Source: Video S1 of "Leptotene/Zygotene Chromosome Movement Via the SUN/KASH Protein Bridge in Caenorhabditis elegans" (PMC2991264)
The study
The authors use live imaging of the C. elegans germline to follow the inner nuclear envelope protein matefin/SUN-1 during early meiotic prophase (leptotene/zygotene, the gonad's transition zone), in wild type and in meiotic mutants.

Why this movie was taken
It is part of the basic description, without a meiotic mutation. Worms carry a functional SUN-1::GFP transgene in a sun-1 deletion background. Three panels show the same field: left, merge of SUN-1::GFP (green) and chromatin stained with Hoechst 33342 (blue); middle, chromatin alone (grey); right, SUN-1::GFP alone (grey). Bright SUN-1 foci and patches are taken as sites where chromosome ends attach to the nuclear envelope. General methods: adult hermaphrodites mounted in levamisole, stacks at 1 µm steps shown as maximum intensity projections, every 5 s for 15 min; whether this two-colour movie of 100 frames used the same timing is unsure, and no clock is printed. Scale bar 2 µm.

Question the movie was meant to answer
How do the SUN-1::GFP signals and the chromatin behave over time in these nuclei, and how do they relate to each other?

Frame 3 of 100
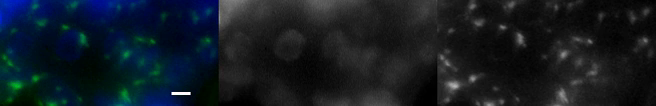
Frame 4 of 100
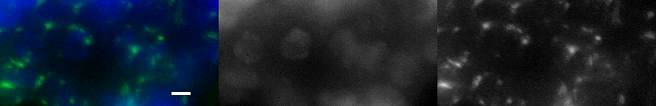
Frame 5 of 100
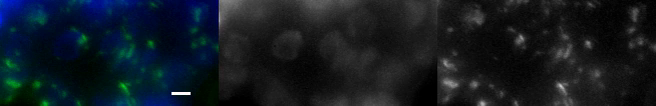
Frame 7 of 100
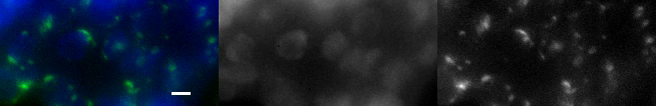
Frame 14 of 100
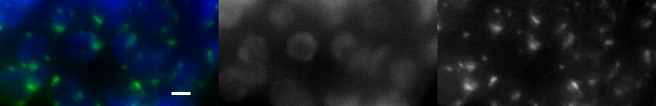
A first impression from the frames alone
SUN-1 travels widely but hardly ever occupies one half of the envelope. Seen: in almost every shown frame the bright SUN-1 assemblies lie on the flank facing the neighbouring nucleus, with excursions to the top and bottom of the rim. The opposite flank, facing the left-hand nucleus, stays nearly empty throughout, even when groups are up to 3 µm apart (around frames 23-25 and 43-46). The notes called the one-sided confinement temporary, but over the full movie the groups still seem to keep to a limited territory. Inference: attached ends may be shuffled inside a bounded zone set by cytoplasmic microtubules, a neighbour or the rachis. Free diffusion over the sphere would visit both flanks. A territory would raise the encounter rate between ends.

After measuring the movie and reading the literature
Chromosome anchors stay on one nuclear half
In the early meiotic worm nucleus followed here, and in 3 of 5 neighbours, the moving envelope patches that hold chromosome ends keep to one side, in the followed nucleus the side where its chromatin is gathered, which is the one-hemisphere confinement the source paper already describes for this movie.

Two limits come first. The test against free diffusion failed to exclude it: simulated walkers starting on one half stay as one-sided as this nucleus in 9-49% of runs. And the cause of the confinement could not be tested, because microtubules, centrosome and rachis are unlabelled.

In early meiosis worm chromosome ends are tethered to the nuclear envelope at bright SUN-1 patches, which motors outside the nucleus drag about. The first reader saw that in one nucleus these patches roam but leave one half of the envelope empty. That is real. With the nucleus tracked by its chromatin, the right flank carried signal in 99 of 99 frames, the top in 63, the bottom in 45 and the left in 3. The blank is not blindness: right-hand signal planted on the left was found in 99 of 99 frames.

It is not universal. Of six nuclei tracked in this movie, four keep a persistent side, one does so weakly and one not at all in projection. Their directions differ, so a stage artefact and a general neighbour-facing rule are both out. In wild-type Video S2 one of three insets is spread over most of the projected rim; my envelope fits failed there, so I give no count. In the SUN-1(G311V) control, which cannot couple to the motors, spots sit all round in three of three nuclei.

In the focal nucleus the territory goes with the chromatin. The raw offset between the two directions is 27°; with the out-of-focus gradient removed it is 9°, and the two directions swing together more closely than in any of 84 time-shifted controls. A shared centring error could inflate that. Offsets are larger, 37-75°, in four crowded nuclei. The zone also changes width, from about 64° to 200° and back to 50°.

So a bounded zone is the best reading, seen but not explained. Which side is chosen, what holds it, and whether it speeds meetings between ends are untested.

None of the main point is new. Citing this video, the paper says movement was 'restricted to one hemisphere of the nucleus' and resembled the polarised chromatin; Figure 1 plots it, and Figures S3 and S5 give wild-type arcs and fixed crescent nuclei. A later paper measured the explored arc and its loss when motion is impaired. What remains is a small measurement, the co-swing, in one nucleus; plain nuclear rotation may explain it.

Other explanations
1) Free diffusion from a one-sided start, with too short a film: not excluded by the test. Two walkers on a sphere of R 1.7 µm starting on one half gave an equally low opposite-half share in 9% (step 0.38 µm), 26% (0.26) or 49% (0.15) of runs; measured step 0.32 µm rms per frame. Agreement with the chromatin direction, persistence in 4 of 6 nuclei and the paper's 27 wild-type nuclei argue against it. About 8%.
2) A neighbour sets the side: about 3%. A's territory points down-left, away from the focal nucleus, and C does not keep a side facing it. The test is a few nuclei only.
3) Rachis, centrosome or microtubule origin sets the side: cannot tell; would need labels. Compatible with the best explanation.
4) Depth or projection artefact: unlikely for the left rim (planted signal found 99/99), but SUN-1 outside the stack is untested. Projection could explain C and the wide S2 inset as views along the pole; also untested.
5) Drift, stage or illumination artefact: rejected. The nucleus is tracked, and nuclei in the same frames point in different directions (-133°, +10°, +103°, +33°).

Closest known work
Nearest: PMC2991264 (source, opened): same movie, same claim. Left as new here: only a per-angle occupancy, a planted-signal control and a measured co-swing of SUN-1 and chromatin directions in 1 nucleus.
PMC3649994 (SPD-3, opened): wild-type SUN-1 tracks overlap, average arc 90° (maximum 164°), 39° in spd-3, 26° in sun-1(jf18), small areas after dynein RNAi. Same explored-area measure; the passages read do not ask which half is avoided.
PMC9908027 (MJL-1, opened): LINC/dynein link at pairing centres and polarised nuclei; no occupancy map in the passages read.
PMC4704784 (zebrafish) and PMC4263375 (mouse): abstract openings only, related bouquet and telomere movement.
Wynne et al. 2012: seen only as a citation in PMC9908027, not opened.

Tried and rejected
Diffusion as a clean refutation: did not work, 9-49% of null runs are as one-sided. Neighbour-facing as a general rule: rejected. Drift or stage artefact: rejected. Blind left flank: rejected by planted signal. My first wording that the zone simply narrows and turns clockwise: withdrawn, since it starts narrow (64°), widens (about 200°), narrows again, and its direction swings back. Raw Hoechst direction: biased by an out-of-focus gradient, corrected in a check. Automatic circle fits in S2, S7, S14, S16: many visibly wrong, not used. Single-spot tracks: longest 18 frames, too short to show a confinement plateau.

